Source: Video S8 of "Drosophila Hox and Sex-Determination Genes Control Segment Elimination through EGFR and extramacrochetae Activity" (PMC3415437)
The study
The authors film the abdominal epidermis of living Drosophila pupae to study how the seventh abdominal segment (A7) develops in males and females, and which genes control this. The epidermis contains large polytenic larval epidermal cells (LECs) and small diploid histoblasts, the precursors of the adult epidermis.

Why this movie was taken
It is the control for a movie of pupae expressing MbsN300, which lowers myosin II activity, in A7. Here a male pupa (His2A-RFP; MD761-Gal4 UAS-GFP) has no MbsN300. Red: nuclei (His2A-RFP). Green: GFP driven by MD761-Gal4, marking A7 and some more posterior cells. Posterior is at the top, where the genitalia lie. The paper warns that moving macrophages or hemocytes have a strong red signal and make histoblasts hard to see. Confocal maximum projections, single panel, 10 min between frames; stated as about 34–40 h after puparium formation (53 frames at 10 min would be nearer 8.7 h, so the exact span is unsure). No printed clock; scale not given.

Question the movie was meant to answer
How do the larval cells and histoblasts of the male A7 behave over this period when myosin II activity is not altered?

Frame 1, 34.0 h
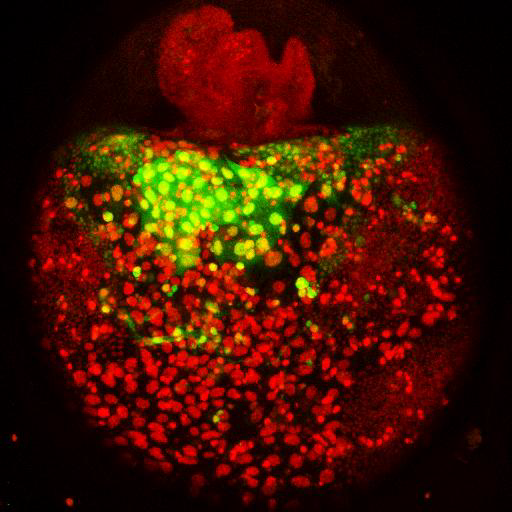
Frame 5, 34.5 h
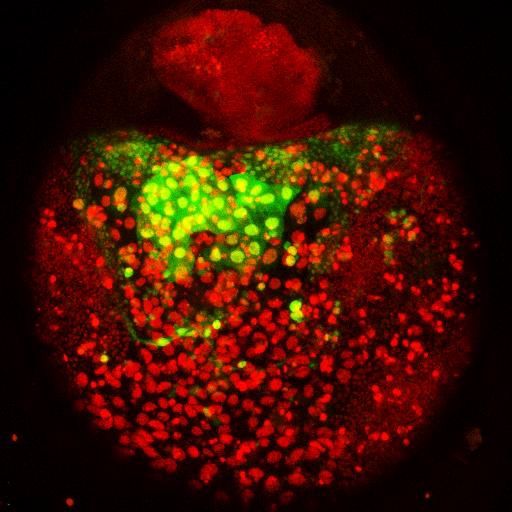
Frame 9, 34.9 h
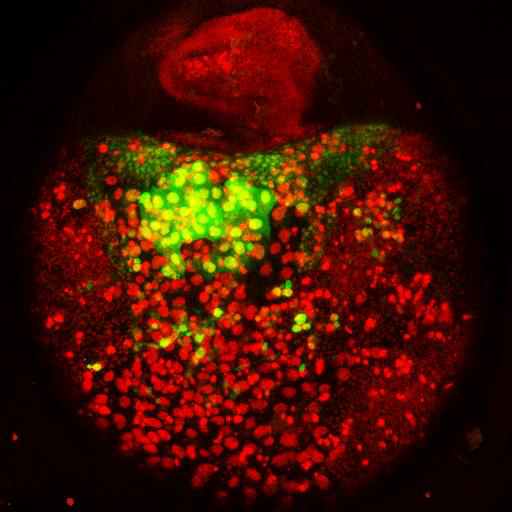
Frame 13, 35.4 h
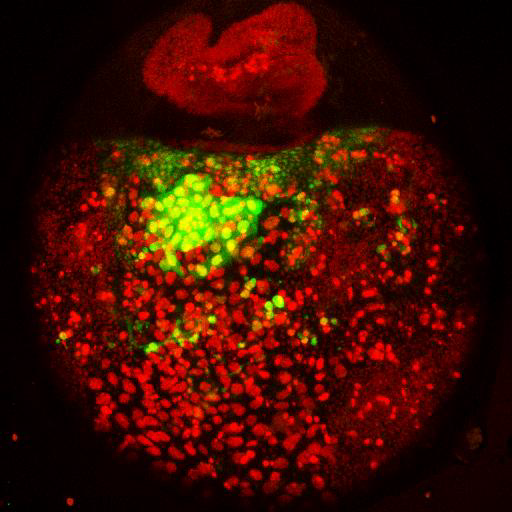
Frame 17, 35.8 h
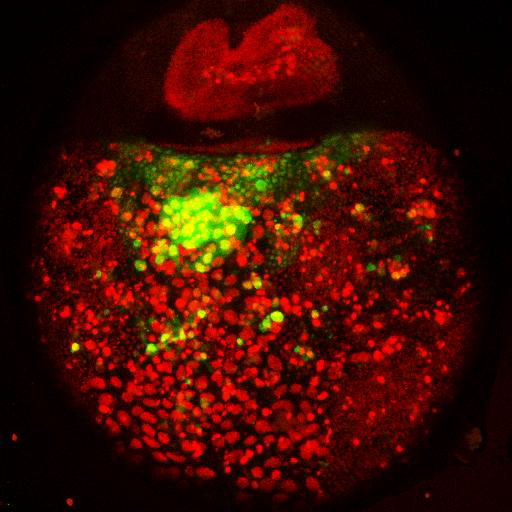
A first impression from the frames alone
The A7 histoblast territory narrows from the start, long before its larval cells are gone. Seen: the weakly GFP-positive field retreats from both lateral ends while LECs still form a large sheet, and by 39.1 h it is a funnel flanked by RFP-only tissue. It deepens at the midline as the LECs retreat, so it changes shape by convergence and does not simply spread. Inference: loss of the male A7 may not be a two-step process (LECs first, histoblasts later); a common contraction could pull both. Invagination at the edges, A6 encroachment, lateral cells rotating out of view, or loss of Gal4 activity at the edges would look similar.

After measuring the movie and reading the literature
Vanishing male fly segment narrows from its sides
In the one unperturbed male pupa filmed with this marker, the precursor cells at both sides of the last abdominal segment move towards the midline, narrowing it while many of its large larval cells are still present.

The cause of the narrowing could not be tested here: there are no tension data, no depth at the edges and no separate A6 label. What follows rests on one control pupa.

In males the seventh abdominal segment (A7) is lost in the pupa. The first reader saw its weakly labelled small-cell field draw in from both sides while large larval cells (LECs) were abundant, and suggested a shared contraction.

The narrowing is real. The field goes from 339 px in frame 1 to 282 in frame 13 and 260 in frame 21, while the outline of the abdomen is steady in the fast phase. The LEC sheet falls from about 12400 to 4100 px over the same frames, so the two overlap; which leads is unresolved. The strip between margin and LECs deepens, but the whole field gets shorter and loses area.

Labelled cells move, so this is not mainly fading. Of tracked weak-GFP nuclei, 40 of 40 on the left and 15 of 17 on the right went medially, at about the speed of the edge; a frozen-frame test gave 0 of 22 and a known shift 23 of 23. Only 57 of 133 candidates could be tracked. Whether A6 follows is less clear: 9 of 15 tracked red-only nuclei outside the edge moved medially, 4 stayed and 2 went laterally.

The movement is not special to A7. Red flow in more anterior rows is also medial, as in the LEC replacement described by Bischoff 2012, who proposes that LECs may pull histoblasts dorsally.

Other pupae give mixed support, one each and roughly staged. Wild-type S12 narrows from 320 to 289 px by frame 21 and then stops. S7, with lowered myosin, keeps its width (367 to 366 px) and only 7 of 31 tracks move medially, though its right side still drifts inward and its field reaches the limb. The emc mutant S13 is flat to frame 31 but then falls to 290 px, so it does not show clean absence; my first measurement of it was cropped and has been replaced.

The source paper prints stills of this movie in Fig S2C, where narrowing is visible but not mentioned. It does not claim larval cells first and histoblasts second: Fig 2 groups them and Fig 3 shows histoblasts delaminating before nests meet.

Best reading (about 75%, inferred): ordinary midline-directed closure carries A7's lateral cells inward, while extrusion removes area. An A7-specific, myosin-dependent contraction is possible (about 8%) but untested. The result is a measured instance of a known process.

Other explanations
(a) Lateral GFP or Gal4 loss with cells staying put: about 3% as main cause; 55 of 57 tracked nuclei move with the edge. Cells that could not be tracked (76 of 133 candidates) might fade.
(b) Folding or extrusion at the lateral edges: about 10% as main cause; projections show no depth, and the paper places extrusion beside the LECs.
(c) Body rotation or curvature: about 4%; edges converge and the outline is steady early. Late right-side narrowing is partly change of abdomen shape.
(d) Active contraction specific to A7, pulling LECs and histoblasts together: about 8%; S7 has a flat width (367 to 366 px) and mostly still left nuclei, as this predicts, but its field reaches the visible limb, stage matching is rough and MD761 drives MbsN300 in both cell types.
(e) Genitalia or margin movement deforming the field: not excluded; midline margin shifts 29 px.

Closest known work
Nearest opened: PMC3314956 (Bischoff 2012; passages read). Same: replacement of LECs with dorsal movement until closure at about 41 h, and the proposal that LEC migration and constriction could pull histoblasts or make space. Differs: the passages and movies seen concern anterior segments (A1-A3), not male A7 or its lateral edge. 
PMC3415437 (source, opened): same movie and overlapping loss of LECs and histoblasts; no lateral narrowing measured. 
PMC10937369 (opened): no A7 account in passages returned. 
PMC7132776 and PMC4682055: only abstract openings seen; LEC actomyosin and genital rotation. 
Left as new: only the measured early medial movement of male A7 lateral histoblasts, in one pupa.

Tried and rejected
My first S13 measurement cut the right band tip at the image crop (y=160); repeated without it: 366 px in frame 1, 361 in frame 31, 343 in frame 41, 290 in frame 61. The late fall may be fading or a shrinking abdomen, but it was not separated from true narrowing. The earlier statement that half of the right-edge retreat was unexplained came from dense red flow; direct tracking of GFP nuclei gives 1.9-2.4 px/frame. Margin-following kymograph fails at the midline. Relative-threshold edges after frame 20, midline anterior edge and S7 bright LEC area were unreliable. S4 has all histoblasts green; S9 is a cross-section without an A7/A6 limit. No account of this narrowing was found in 7 searches.

